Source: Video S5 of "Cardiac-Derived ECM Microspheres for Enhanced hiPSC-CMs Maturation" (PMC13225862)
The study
The authors make porous microspheres (about 0.2 mm across when made) from decellularized pig heart matrix, seed them with cardiomyocytes derived from human induced pluripotent stem cells (hiPSC-CMs), and test how the cells behave in short culture and over 8 months.

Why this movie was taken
It is one of a series of recordings, from day 30 to day 240, used to follow contractile activity in long-term culture; this one is day 60. It is a single brightfield view with no fluorescent marker, so only shape, brightness and movement can be read. The cells carry a GCaMP calcium sensor, but it is not imaged here. The round dark objects are the cell-seeded microspheres; the paper does not identify the curved bright band or other surroundings. No drug or electrical stimulation is described. The methods give 100 frames per second on a temperature-controlled stage, but the timing of this short file is not stated; no clock or scale bar is visible.

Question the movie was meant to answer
At day 60, is there any movement of the cell-covered microspheres, and if so, where, how regular is it, and how do different regions compare in timing?

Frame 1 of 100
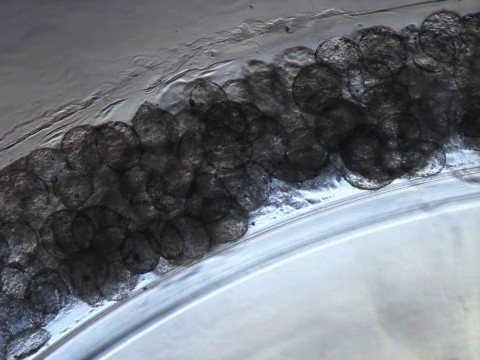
The system is a small engineered cardiac tissue: human iPSC-derived cardiomyocytes growing on and probably within porous microspheres of decellularized pig heart matrix, which give them adhesion sites and a deformable scaffold. By day 60 the microspheres have gathered into a continuous band several spheres deep. They press against and overlap one another, yet most keep a rounded outline, so the scaffold has not collapsed or been pulled into one compact mass. The dense centres probably reflect stacked matrix and cells blocking light; individual cardiomyocytes, their sarcomeres and any cell bridges between spheres cannot be resolved.

In other work, hiPSC-CMs often beat without stimulation, because these immature cells depolarize on their own. Each action potential lets calcium in, triggers more release from the sarcoplasmic reticulum, and activates actin-myosin shortening. Gap junctions can carry the excitation from cell to cell, and adhesions pass the force to the matrix, so a contraction should tug whole spheres and their neighbours.

The movie therefore tests whether the cells still contract, and whether touching spheres move together, in sequence or independently. Movement alone cannot prove electrical coupling, since a passive sphere can be dragged. This single frame gives the starting arrangement; it cannot show whether the tissue is relaxed or mid-contraction.

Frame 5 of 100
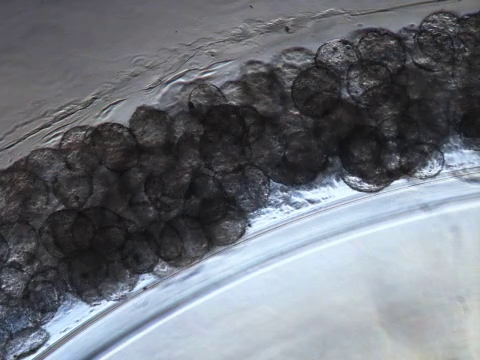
The tissue has probably just begun a beat. After a slight shift of the whole band over frames 3 and 4, spheres along its length jump together by frame 5. Left of centre they slide along the band, and on the right they move toward the inner curved edge. The far-left spheres move less and in another direction, toward the band's outer side. Because neighbouring parts move differently while the curved edge stays put, the tissue is deforming and the stage is not drifting. Several middle spheres also change in overlap and sharpness, suggesting tilt or movement in depth.

So abrupt a start fits calcium-triggered shortening of cardiomyocytes pulling on the matrix, with no described stimulus. The quiet opening frames suggest that frame 1 showed the resting state. Both halves are already moving at this sampling, so one frame cannot say which led. Shared excitation could explain the joint start, but so could a few contracting spheres dragging attached neighbours. One displacement cannot yet show rhythm.

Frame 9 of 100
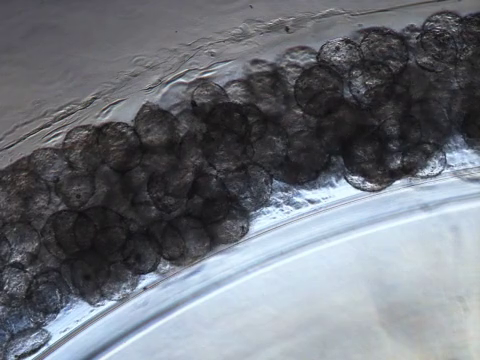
The tissue finishes shortening and relaxes, so the first displacement now looks like part of a beat and not a one-way slump. Spheres move further at frame 6 (frame 7 repeats that image), and the right half gains most: at frame 5 it had covered only about half its excursion, against roughly three quarters or more left of centre. By frame 8 the left-centre spheres are almost back, while the large inner sphere has kept most of its displacement. It lifts clearly by frame 9, when the rest of the band is already sliding past its starting place.

Shortening and relaxation therefore both run earlier left of centre than on the right. A wave of excitation entering from the left would give this order, but thicker or more heavily loaded tissue on the right could also respond later. Relaxation presumably follows calcium being pumped back into the sarcoplasmic reticulum and out of the cell, releasing myosin, while the stretched matrix recoils. The far-left spheres swing less, but they do take part. Rhythm needs a second beat.

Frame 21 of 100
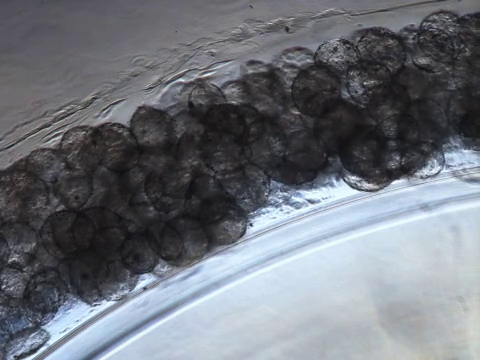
The tissue completes its relaxation, settles slowly, and then contracts again, so it is beating repeatedly. By frame 10 the large inner sphere is fully lifted, but the band as a whole has swung slightly past its resting place, opposite to the contraction. It creeps back over the next several frames and is still only by about frame 17. By frame 21 spheres across much of the band have jumped again, with left-centre spheres sliding along it to the left and those on the right starting toward the inner curved edge. The edge itself stays fixed.

The overshoot and slow return suggest a springy, viscous matrix, or a pull from tissue beyond the view. The quiet that follows fits cardiomyocytes that relax fully, then fire again, probably through spontaneous depolarization. The second onset comes about 16 frames after the first, including repeated frames, and one interval cannot establish regularity. At frame 21 the left-centre spheres have again covered more of their path than the right half will appear to start with, although shared excitation and mechanical dragging both remain possible.

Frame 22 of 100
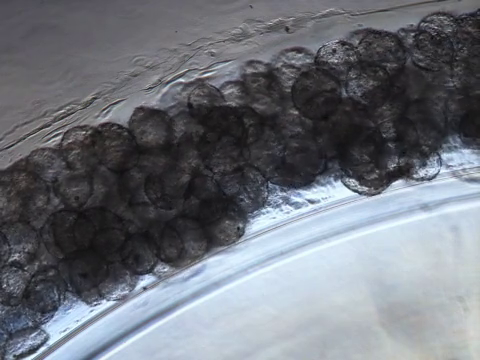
The tissue is still shortening in its second beat, and most of what remains is on the right. Left-centre spheres had made roughly two thirds of their movement by frame 21, the right half less than half of its own. In this step the large dark middle sphere and especially the large inner sphere move further toward the curved edge. Some spheres change in overlap and visible surface, which suggests tilting or movement in depth. The far-left spheres add a small movement toward the band's outer side.

The first beat had the same order: an earlier start left of centre, then a further inward pull on the right. Its return about 16 frames on suggests a similar activation pattern and stable attachments, with cardiomyocytes presumably still building force as calcium stays high. The later right-side peak could mean later excitation, but thicker or softer tissue taking longer to load would look the same. The dark material between the inner sphere and its small neighbour may be a tissue link that passes on force; brightfield cannot show whether it contains cardiomyocytes.

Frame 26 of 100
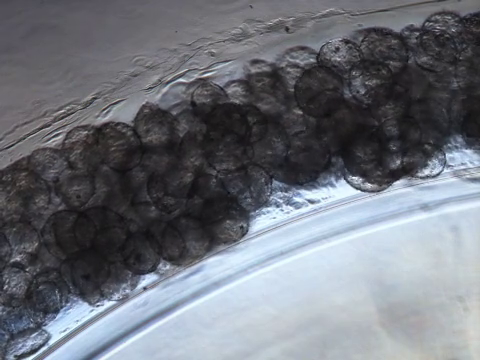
The tissue relaxes from its second contraction in the same order as the first. Frames 22 to 24 are one image repeated, so they do not show the cardiomyocytes holding force. In the next distinct image, frame 25, outer spheres left of centre have already made most of their return, while the large inner sphere has barely lifted from the curved edge. By frame 26 the recoil has spread through the band: the left-centre spheres pass their resting place and the inner sphere now moves clearly away from the edge. Neighbours to its right change overlap as if tilting back. The far-left spheres also swing along the band with the rest.

Presumably calcium is falling and myosin releasing, so strained matrix can recoil. The left side relaxing first, as it shortened first, now holds for two beats and suggests a stable regional order. Later activation on the right, slower calcium decline there, or slower recoil of a deeper, more heavily loaded region remain possible, and brightfield cannot separate them.

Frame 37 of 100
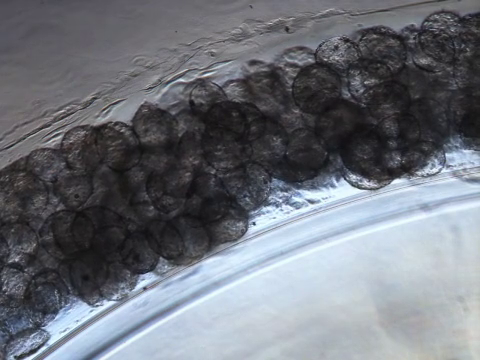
The tissue completes its second relaxation and then settles. By frame 27 the large inner sphere is fully lifted from the curved edge and neighbours to its right have regained distinct outlines, as if tilting back into focus. As after the first beat, the whole band has swung slightly past its resting place. It creeps back until about frame 33 and then stays almost still, so frame 37 shows rest, not a third beat.

The spheres return to nearly the same arrangement, which fits a matrix that stores strain elastically and attachments that survive each beat. The fast recoil followed by a slow creep suggests that the matrix also has a viscous component, unless tissue out of view helps pull the band back. Underneath, calcium has probably been cleared and myosin released, while the cardiomyocytes drift toward their next spontaneous depolarization.

The first onset-to-onset interval was about 16 frames. A similar number has now passed since the second onset without another, but this stretch also contains repeated frames, so it does not yet show a slower beat. No region moves early during the pause.

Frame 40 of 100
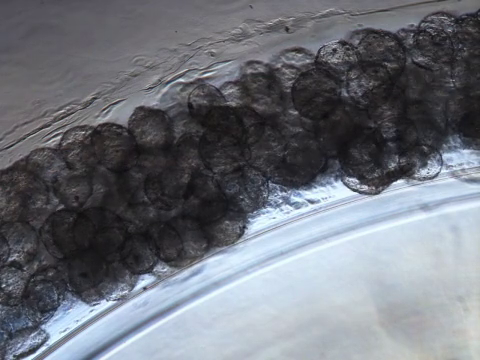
The tissue fires a third beat. The spheres rest through frame 39, then within one frame step outer spheres left of centre slide along the band, while outer, middle and inner spheres on the right shift toward the curved edge. The far-left spheres move less, toward the band's outer side. Recruitment of the same regions in the same directions suggests that the contracting cells and their attachments to matrix and neighbours stay stable from beat to beat. The dark strip between the large inner sphere and its small neighbour reappears with contraction, probably because shortening tilts or compresses material there.

The second onset-to-onset interval is 19 frames against 16 for the first, but the second contains more repeated images. Without the clear repeats the two are about 16 and 14, and less if near-identical rest frames are dropped too, so any unevenness is small and uncertain. A fairly steady spontaneous depolarization would explain this. Here the whole contraction falls inside one step, so the onset itself does not show which region led; shared excitation and mechanical dragging both remain possible.

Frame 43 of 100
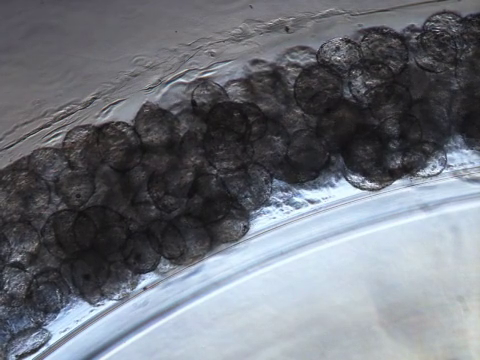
The tissue relaxes from its third contraction, and the left side starts while the right is still shortened. By frame 41 far-left and left-centre spheres have begun sliding back, yet the large inner sphere is drawn slightly further toward the curved edge. At frame 42 the left-centre spheres are close to rest and the inner sphere still sits low. By frame 43 recoil is widespread: the inner sphere lifts, the spheres above it regain outlines, the dark strip beside it shortens, and the band swings past its resting place.

Neighbouring regions moving in opposite senses at frame 41 means the band deforms internally; one rigid swing would not do this. The same left-before-right order has now appeared in three beats. It would fit excitation that reaches the left side first, with calcium falling there first, but lighter loading on the left could also let it relax sooner. In other work on flat hiPSC-CM sheets, the order of contraction did not always follow the order of electrical excitation (PMC7511828), so this motion cannot map conduction by itself.

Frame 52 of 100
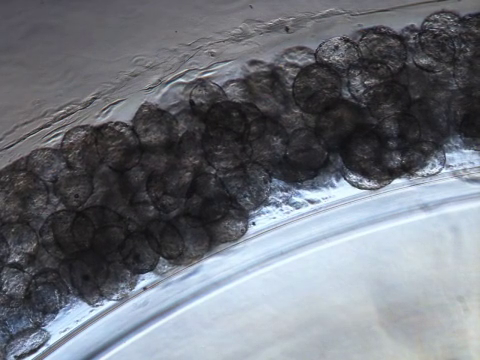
The tissue finishes relaxing after its third beat and then rests, with no fourth contraction by frame 52. From frame 44 all regions lie slightly past their resting places and creep back together, reaching rest near frame 51. The curved edge remains fixed. The spheres return to nearly the same overlaps, which supports recoil of the matrix and attachments that survive each cycle; the slow last part again suggests a viscous matrix or a pull from tissue beyond the view.

The fast movement took the same small number of distinct images as in the first two beats, so the second contraction was not really longer. Underneath, the cardiomyocytes have presumably cleared calcium and are recovering excitability before the next spontaneous depolarization.

Only about 12 frames have passed since the third onset, so this pause gives no sign of a missed beat. Because all regions creep back together, it adds nothing on regional timing.

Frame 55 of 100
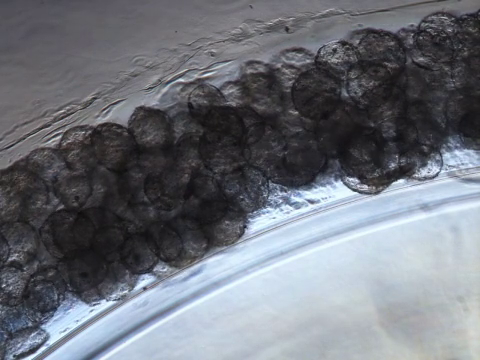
The tissue fires a fourth beat after resting through frame 54. By frame 55, outer spheres left of centre have slid along the band and the large inner sphere has moved toward the fixed curved edge. The dark strip beside it is back, neighbours above have changed overlap, and the far-left spheres shift less, toward the band's outer side. This repeat of the same pattern supports stable contractile sites and matrix attachments, with calcium-triggered shortening presumably driving it.

The three intervals are 16, 19 and 15 frames as counted, or roughly 14, 16 and 13 without the clearly repeated images. The rhythm so far is therefore fairly even, and the apparent long interval comes partly from the repeats. A spontaneous pacemaker of nearly constant rate fits this, although neither its place nor its rate in seconds can be read here. The whole onset again falls inside one frame step, which hides any lead of one region over another.

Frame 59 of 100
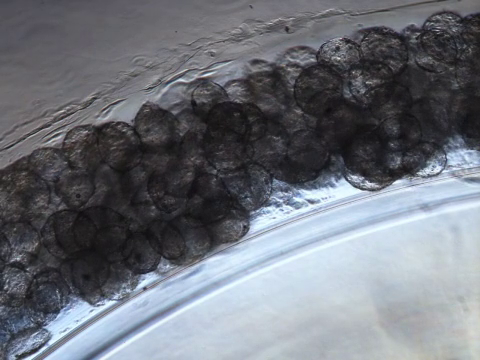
The tissue relaxes from its fourth contraction, with the left side again ahead. At frame 56 the outer left-centre spheres and the far-left ones have already begun to return, while the large inner sphere is still being drawn closer to the fixed curved edge. By frame 57, which frame 58 repeats, the left-centre spheres are most of the way back and the inner sphere remains low. By frame 59 it has lifted, the dark strip beside it has shrunk, and spheres above it show distinct outlines again, as if tilting back. The whole band has also swung slightly past rest, as after earlier beats.

The inner sphere's late return now recurs in four beats, pointing to a lasting regional difference. Later activation, slower calcium decline, or heavier loading could each produce it; movement alone cannot separate them. The fourth beat takes as many distinct images as the others, so contraction duration looks constant. Presumably calcium is falling and myosin releasing while strained matrix pulls the spheres back.

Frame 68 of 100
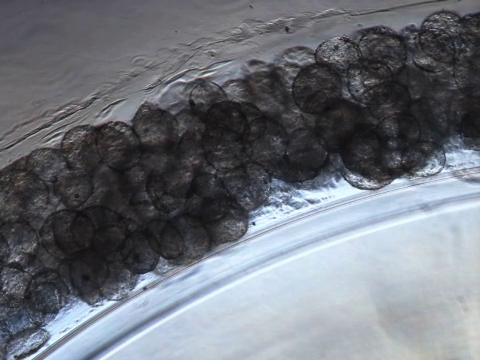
The tissue completes its fourth relaxation and settles, with no fifth contraction by frame 68. The large inner sphere has no further to rise by frame 61. From the overshoot at frames 59 and 60, all regions, not only those left of centre, creep back along the band together and reach rest at about frame 68. The overshoot is a few hundredths of a sphere's diameter, against just under a tenth for the inner sphere's contraction. The overlaps then match those of earlier rests, so matrix and attachments appear to recover without lasting slippage.

A fast recoil followed by a slow common return is what a viscoelastic scaffold would do, though a pull from tissue beyond the view could add to it. Underneath, calcium has presumably been cleared and the cardiomyocytes are moving toward their next spontaneous depolarization. Only 13 frames, some repeated, have passed since the fourth onset, so no beat is overdue. With all regions settling at the same pace, regional timing gains no new evidence.

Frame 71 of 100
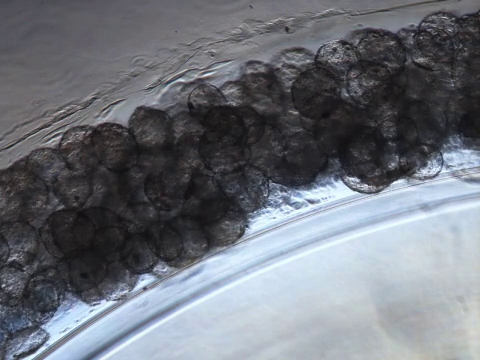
The tissue fires a fifth beat. The spheres rest through frame 70, then by frame 71 outer spheres left of centre have slid along the band to nearly their full extent, while outer, middle and inner spheres on the right have moved only part of their way toward the fixed curved edge. The dark strip beside the large inner sphere is back. The inner sphere to its left loses its distinct outline against the darker one it overlaps, probably because contraction tilts it or shifts it in depth. The far-left spheres move less, toward the band's outer side.

The intervals are now 16, 19, 15 and 16 frames, or about 14, 16, 13 and 13 without clear repeats. This supports a fairly steady spontaneous pacemaker. Presumably calcium release is again driving shortening through the same attachments. Catching the left near its peak while the right is still on its way fits the left-first order of earlier beats, although differences in loading could produce it without a delay in excitation.

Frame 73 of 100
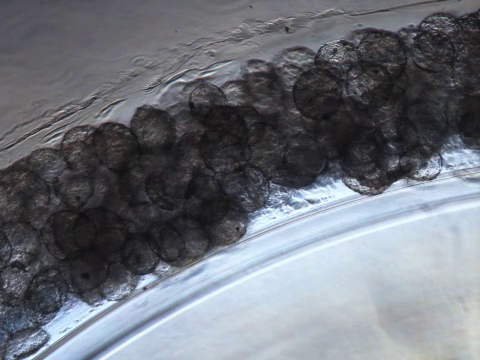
The tissue passes the peak of its fifth contraction at different times in different regions. At frame 72 the large inner sphere is pulled further toward the fixed curved edge and the far-right spheres still shorten along the band, while outer left-centre and far-left spheres already slide back. By frame 73 the left-centre return has continued, yet the large inner sphere stays low and the dark strip beside it remains.

Regions moving in opposite directions at the same moment show that the band deforms internally; it does not swing as one rigid block. Presumably cardiomyocytes on the left are already losing force as calcium falls, while those on the right are still building or holding theirs. Excitation that arrives from the left would give this order. Slower calcium decline, or a heavier load around the inner sphere, could also delay the right side.

A further inward pull on the right after onset has now been seen in every beat, smaller when the onset frame already caught the contraction near its peak.

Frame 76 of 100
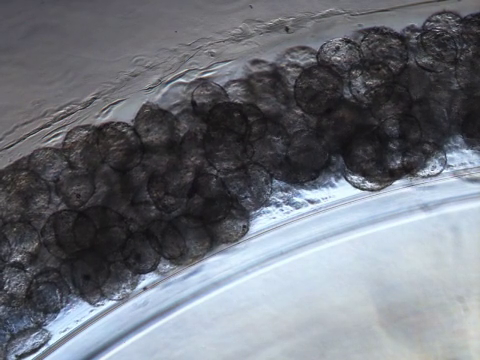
The tissue recoils quickly from its fifth contraction. Frames 73 to 75 are one image repeated, so the apparent hold says nothing about force. By frame 76 the large inner sphere has lifted from the fixed curved edge, the dark strip beside it has shrunk, and neighbours above and to its right show distinct outlines again, as if tilting back. Outer spheres left of centre have slid past their resting place, and the far-left ones have swung the same way. Presumably falling calcium has released myosin and the strained matrix is recoiling.

Across five beats, the inner sphere's clear lift comes at about frames 9, 26, 43, 59 and 76, so relaxations recur every 16 to 17 frames as counted. Without repeated images the intervals are about 14, 16, 13 and 13. Each beat also takes the same number of distinct images from onset to lift. Both counts describe a fairly steady rhythm with beats of similar length, which fits a stable spontaneous pacemaker but does not locate it.

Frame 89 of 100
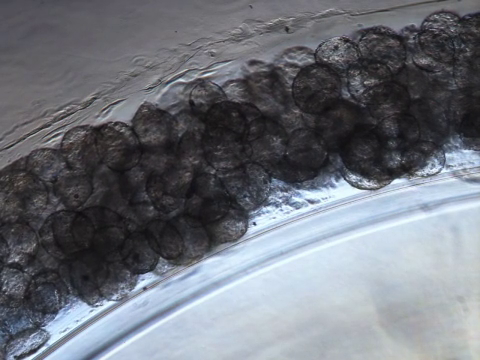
The tissue completes its fifth relaxation and then pauses, with no sixth contraction by frame 89. By frame 77 the large inner sphere is fully lifted and the band lies slightly past rest, as after earlier beats. All regions creep back together and reach their usual resting place near frame 84. They then keep drifting very slowly in the direction of contraction, with no jump and no change in overlaps. Such a drift fits a viscous matrix still relaxing when no new beat resets it; a slow rise in resting tension would look the same.

Eighteen frames have now passed since the fifth onset, or about 16 without clear repeats. That equals or exceeds the earlier intervals counted the same way, and a whole beat is unlikely to have been missed. After earlier beats the next contraction came soon after the band regained its resting place; here it has not. The next beat is therefore due or slightly late. Presumably calcium has been cleared and the pacemaking cardiomyocytes are still depolarizing toward threshold. The shared drift gives no regional timing.

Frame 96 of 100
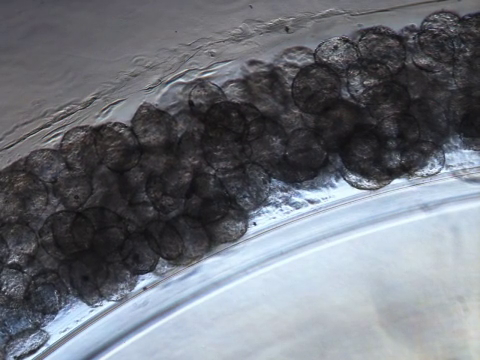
The tissue ends its long pause and probably begins its sixth beat on the left. Until frame 95 all regions only drift slowly together, slightly past their usual resting place. Between frames 95 and 96 the outer left-centre spheres slide along the band, clearly more than during the drift, while spheres on the right move only about a third as far. The large inner sphere still keeps its distance from the fixed curved edge. The movement is a small fraction of a full contraction, and it runs in the direction in which earlier beats carried these spheres.

So the left appears to lead the right, which agrees with its earlier return in previous beats. An excitation wave starting on or beyond the left would do this; lighter loading that lets the left shorten first would too.

About 25 frames have passed since the fifth onset, or about 22 without clear repeats, longer than any earlier interval. Probably the pacemaking cardiomyocytes depolarized more slowly this time, or one excitation failed to fire or spread; brightfield cannot distinguish these.

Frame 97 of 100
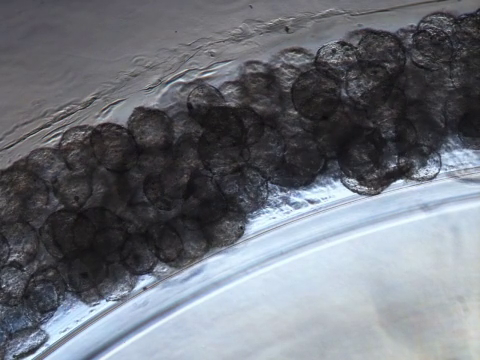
The tissue carries its sixth beat across the whole band, so the long pause was a delay and not arrest. The movement that had begun left of centre at frame 96 becomes a full slide along the band, while on the right outer spheres and the large inner sphere, nearly still until now, move toward the fixed curved edge. The far-left spheres move toward the band's outer side. The dark strip between the inner sphere and its small neighbour reappears. Presumably calcium release is again driving shortening through the same attachments, which the long rest has not altered.

This interval is 26 frames against 15 to 19 before, or about 23 against 13 to 16 without clear repeats, so repeated images do not explain the pause. It is about one and a half times the usual interval. One skipped beat from a steady pacemaker would give nearer twice, so slower spontaneous depolarization or a pacemaker reset is more likely. Other recordings of spontaneously beating hiPSC-CM tissue also find that the beat interval varies (PMC6773847). The left start fits excitation spreading rightward, but dragging by early-contracting spheres remains possible.

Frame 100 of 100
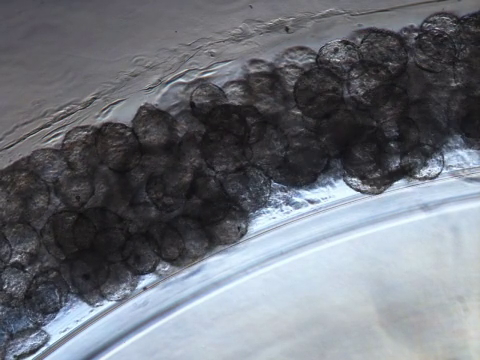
The tissue starts to relax from its sixth contraction, again on the left first, and the recording ends mid-recoil. Frame 98 repeats frame 97. At frame 99 outer left-centre and far-left spheres have begun to slide back, while the large inner sphere and its neighbours on the right have not moved. At frame 100 the left-centre spheres are close to rest and the large dark middle sphere lifts. The inner sphere shifts along the band but stays low near the fixed curved edge, its dark strip still present. The long pause therefore delayed this beat without visibly changing its course. Presumably calcium is falling and myosin releasing while strained matrix recoils.

At day 60, then, the spheres move in six recurrent beats, the first five fairly evenly spaced and the sixth late. Spheres left of centre shorten and relax ahead of those on the right. The far-left spheres move about half as far or less, and toward the band's outer side. Excitation spreading from the left fits best, but brightfield cannot exclude uneven mechanical loading or locate a pacemaker.

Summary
Human iPSC-derived cardiomyocytes on porous heart-matrix microspheres form a contractile tissue at day 60: a band several spheres deep that shortens and recoils without described stimulation. Six contractions begin at about frames 5, 21, 40, 55, 71 and 96–97. In each, outer spheres left of centre slide along the band while spheres on the right move toward the inner curved edge, which stays fixed. The far-left spheres move about half as far or less, toward the band's outer side. The large inner sphere's excursion is just under a tenth of its diameter, and it lifts clearly near frames 9, 26, 43, 59 and 76. After each completed beat the whole band swings slightly past rest and creeps back; the movie ends during the sixth relaxation.

Presumably, spontaneous depolarization releases calcium, actin-myosin shortening pulls on the matrix through adhesions, and calcium removal lets the strained matrix recoil. Gap junctions could spread excitation between spheres, but neither calcium nor junctions are visible. Beats per minute cannot be given: six beats in 100 frames at 100 frames per second would be implausibly fast, and the file contains repeated images, so its timing is not the recorded one.

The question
The movie answers most of it. Movement is clear: six beats, shown by rest against contraction (frames 4–6, 39–40, 54–55, 70–71, 95–97) and recoil (frames 26, 59, 76). It involves the whole visible band, with the smallest movement at the lowest far left. The first four intervals are fairly even, 15 to 19 frames as counted or about 13 to 16 without clear repeats; the fifth is longer, 26 or about 23. Repeats also explain the apparently held contractions at frames 22–24 and 73–75. Regions differ in timing: left of centre leads the right by about one frame or less. The left is nearer its peak at frames 5 and 21, moves first at frame 96, and returns while the right is still shortened (frames 41, 56, 72, 99). Whether this order comes from electrical conduction or uneven mechanical loading remains unanswered.

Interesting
First, the left shortens and relaxes before the right, and the large inner sphere returns late in all five completed beats. Excitation spreading from the left, slower calcium decline on the right or heavier loading there could cause this. I am fairly sure of the order, unsure of its cause; in flat hiPSC-CM sheets, contraction order did not always match electrical order (PMC7511828). Imaging GCaMP with motion at full frame rate, then repeating the calcium imaging with a myosin inhibitor such as blebbistatin, would separate excitation from mechanics.

Second, the pause before the sixth beat is about one and a half times the usual interval, yet the next contraction recruits the same regions. Slower depolarization or a pacemaker reset could explain this. Confidence in the cause is low from one pause in a file of unknown timing; longer timestamped recordings with field-potential or voltage-dye measurements would test it.

Third, the band overshoots rest after each completed beat and creeps back together, drifting further during the long pause. A viscoelastic matrix would do this, as could a pull from tissue out of view. The motion is clear, its cause is not. Wider-field imaging, and stretching cell-free microspheres to measure their creep, would help.

